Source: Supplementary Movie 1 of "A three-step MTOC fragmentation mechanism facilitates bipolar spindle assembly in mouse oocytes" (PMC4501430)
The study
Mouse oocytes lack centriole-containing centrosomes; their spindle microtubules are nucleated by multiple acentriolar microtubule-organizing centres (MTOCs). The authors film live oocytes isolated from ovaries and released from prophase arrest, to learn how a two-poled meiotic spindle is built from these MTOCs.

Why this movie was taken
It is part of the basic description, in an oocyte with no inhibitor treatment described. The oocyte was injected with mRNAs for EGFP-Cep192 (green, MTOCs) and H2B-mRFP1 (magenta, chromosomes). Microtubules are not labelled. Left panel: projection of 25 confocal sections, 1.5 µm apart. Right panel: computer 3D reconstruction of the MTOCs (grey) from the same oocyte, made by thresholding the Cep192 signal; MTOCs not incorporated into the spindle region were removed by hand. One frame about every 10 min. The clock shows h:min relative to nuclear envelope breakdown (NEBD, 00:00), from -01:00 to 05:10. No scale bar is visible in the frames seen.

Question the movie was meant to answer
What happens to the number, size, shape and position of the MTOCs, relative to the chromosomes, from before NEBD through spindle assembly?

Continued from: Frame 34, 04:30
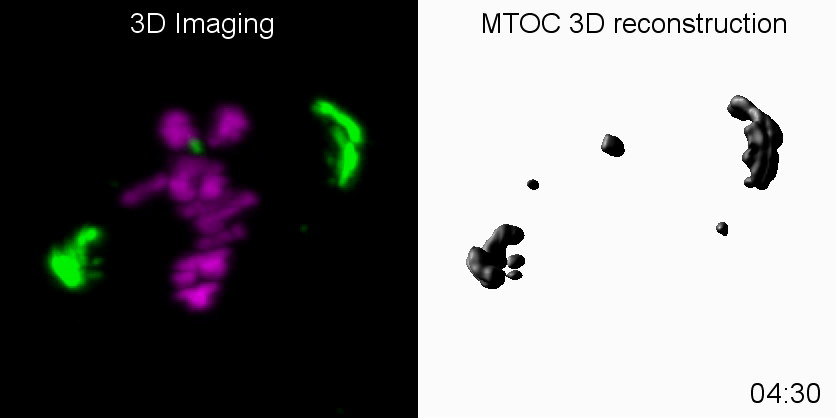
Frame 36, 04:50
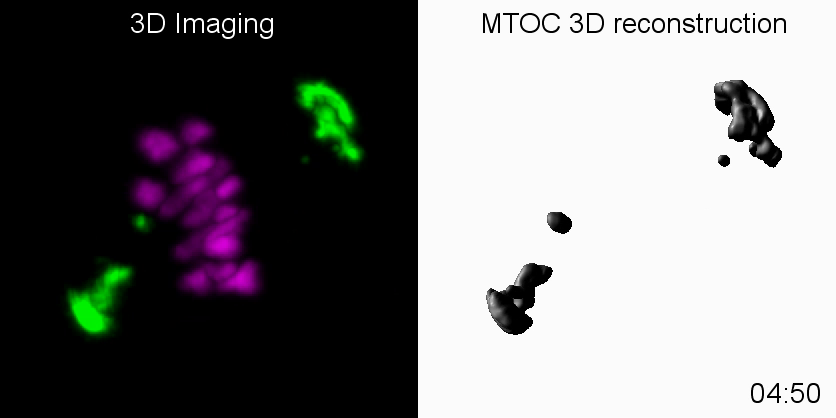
The oocyte is nearly done sorting its MTOCs: almost all the Cep192 material now sits at the two poles, and the last large stray has not yet left the chromosomes. The MTOC between the edge bivalents at 04:30 overlaps the plate at 04:40. By 04:50 it lies on the poleward side of the plate, but close beside a rounded bivalent that also stands off the plate, so the two may still be linked. The trapping suggested at 04:30 therefore remains possible, although a pull toward the nearer pole may already have begun.

The reconstruction falls from about seven bodies to about four. The two pieces beside that pole become attached arms, probably drawn in by dynein or HSET, and a small body nears the opposite pole by 04:40, then stays just short of it. The opposite pole broadens into several lobed bands, perhaps partly through turning, and still looks clustered rather than fused.

The thin rod no longer reaches toward the pole. By 04:50 many bivalents lie as parallel rods along the spindle axis, consistent with two-sided tension, though three rounded ones remain at the plate's edge. The axis turns while pole separation stays roughly steady, suggesting a fairly stable spindle length.

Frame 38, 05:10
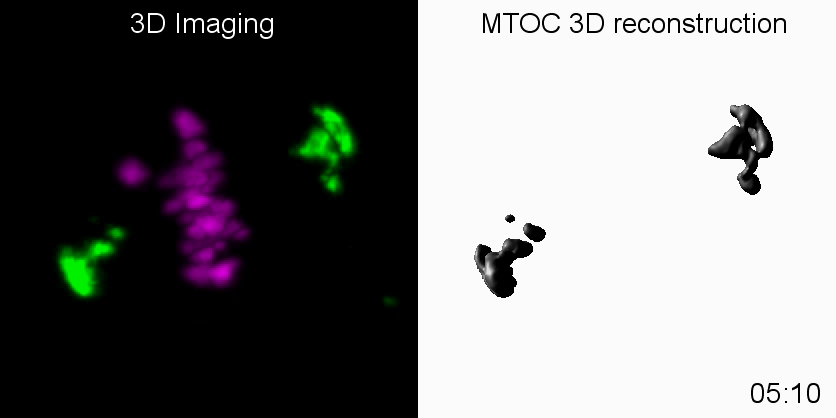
The oocyte ends the film in a nearly complete bipolar metaphase, with its bivalents in a tighter plate and almost all its Cep192 at two poles. The large stray MTOC stays beside an edge bivalent until 05:00; by 05:10 it lies just off the nearer pole's arm, probably released and then carried by dynein or HSET. At the opposite pole, the small nearby body gives way to an inward projection, probably by joining. The total stays near four because a tiny new piece appears beside the nearer pole, and both poles still look like clustered fragments.

Two of the three edge bivalents join the plate by 05:00, but one remains off it, and no chromosomes separate. The unaligned bivalent probably still lacks stable two-sided attachment. The poles appear about 7% closer than at 04:50, but chromosomes and poles alike looked larger in that frame, so display scale explains most or all of the drop and the spindle keeps a nearly steady length. A dim Cep192 body outside the spindle, absent from the reconstruction, is probably a cytoplasmic MTOC.

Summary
A mouse oocyte builds its spindle without centrioles by breaking a few large MTOCs into many small ones, then sorting them to two poles. Six uneven Cep192 bodies at -01:00 stretch into ribbons along the nucleus and become several dozen fragments by -00:10, before NEBD. After 00:00 the fragments regroup around condensing bivalents, which form an open ring by 01:00. The array elongates from 01:20 and has two compact poles by 02:10, while many MTOCs and unaligned bivalents still lie between them. Sorting is not one-way: the count dips to about eleven at 01:30, climbs to the high twenties by 02:40, then falls to about thirteen at 03:40 and four at 05:10, when nearly all the MTOC material sits at two poles flanking a plate with one bivalent off it. The bivalents draw together steadily from 02:30 to 03:00 even while sorting stalls. Dynein on the envelope, RanGTP-promoted microtubule growth, kinesin-5 sliding and dynein or HSET gathering probably drive these steps, but none was visible here.

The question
The movie answers this clearly for the overall sequence. MTOCs go from few, large and mostly one-sided (-01:00) to many, small and spread around the nucleus (-00:10), then to fewer mixed clusters among and around the chromosomes (01:00), two polar masses with fragments between (02:10, 02:50), and two lobed poles either side of the plate (05:10). The answer is partial for exact numbers and sizes, because thresholding, close packing and hand removal affect counts, and two frames (02:00, 04:50) seem to be displayed about a tenth larger. It does not show whether fragments fuse, or which motors move them, and it follows a single oocyte.

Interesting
1. Poles compact by 02:10, well before bivalents align, so bipolarity may not need stable kinetochore attachments. The order is clear; independence is a guess. In other work, mouse oocytes lacking Ndc80 fail to hold a bipolar spindle, but Ndc80/Nuf2 fragments that cannot bind microtubules partly restore it by recruiting Prc1 (PMC7253481). Kinetochores may thus matter more as scaffolds than through attachment. Test by filming Cep192 in oocytes rescued with those fragments.

2. Pole separation is about 15% shorter at 05:10 than at 02:10, and most of the loss comes by 02:50, as the bivalents close up. The spindle may overshoot, then contract as inward forces or two-sided attachments strengthen. Confidence is moderate to low, since tilt shortens projections. Halving Kif11 impairs elongation (PMC12457643), so outward force is limiting. Test with 3D pole coordinates across oocytes, labelled microtubules, and partial kinesin-5 or HSET inhibition after 02:10.

3. One large MTOC stays with the bivalents from about 03:20 to 05:00, leaving for the pole on whose side the unaligned bivalent remains at 05:10. Bound microtubules may hold fragments back, and a late MTOC may disturb attachment. The lingering is fairly secure, given 10-minute sampling; the link is speculative. Test by faster imaging with labelled kinetochores and microtubules, and laser ablation of the lingering MTOC.

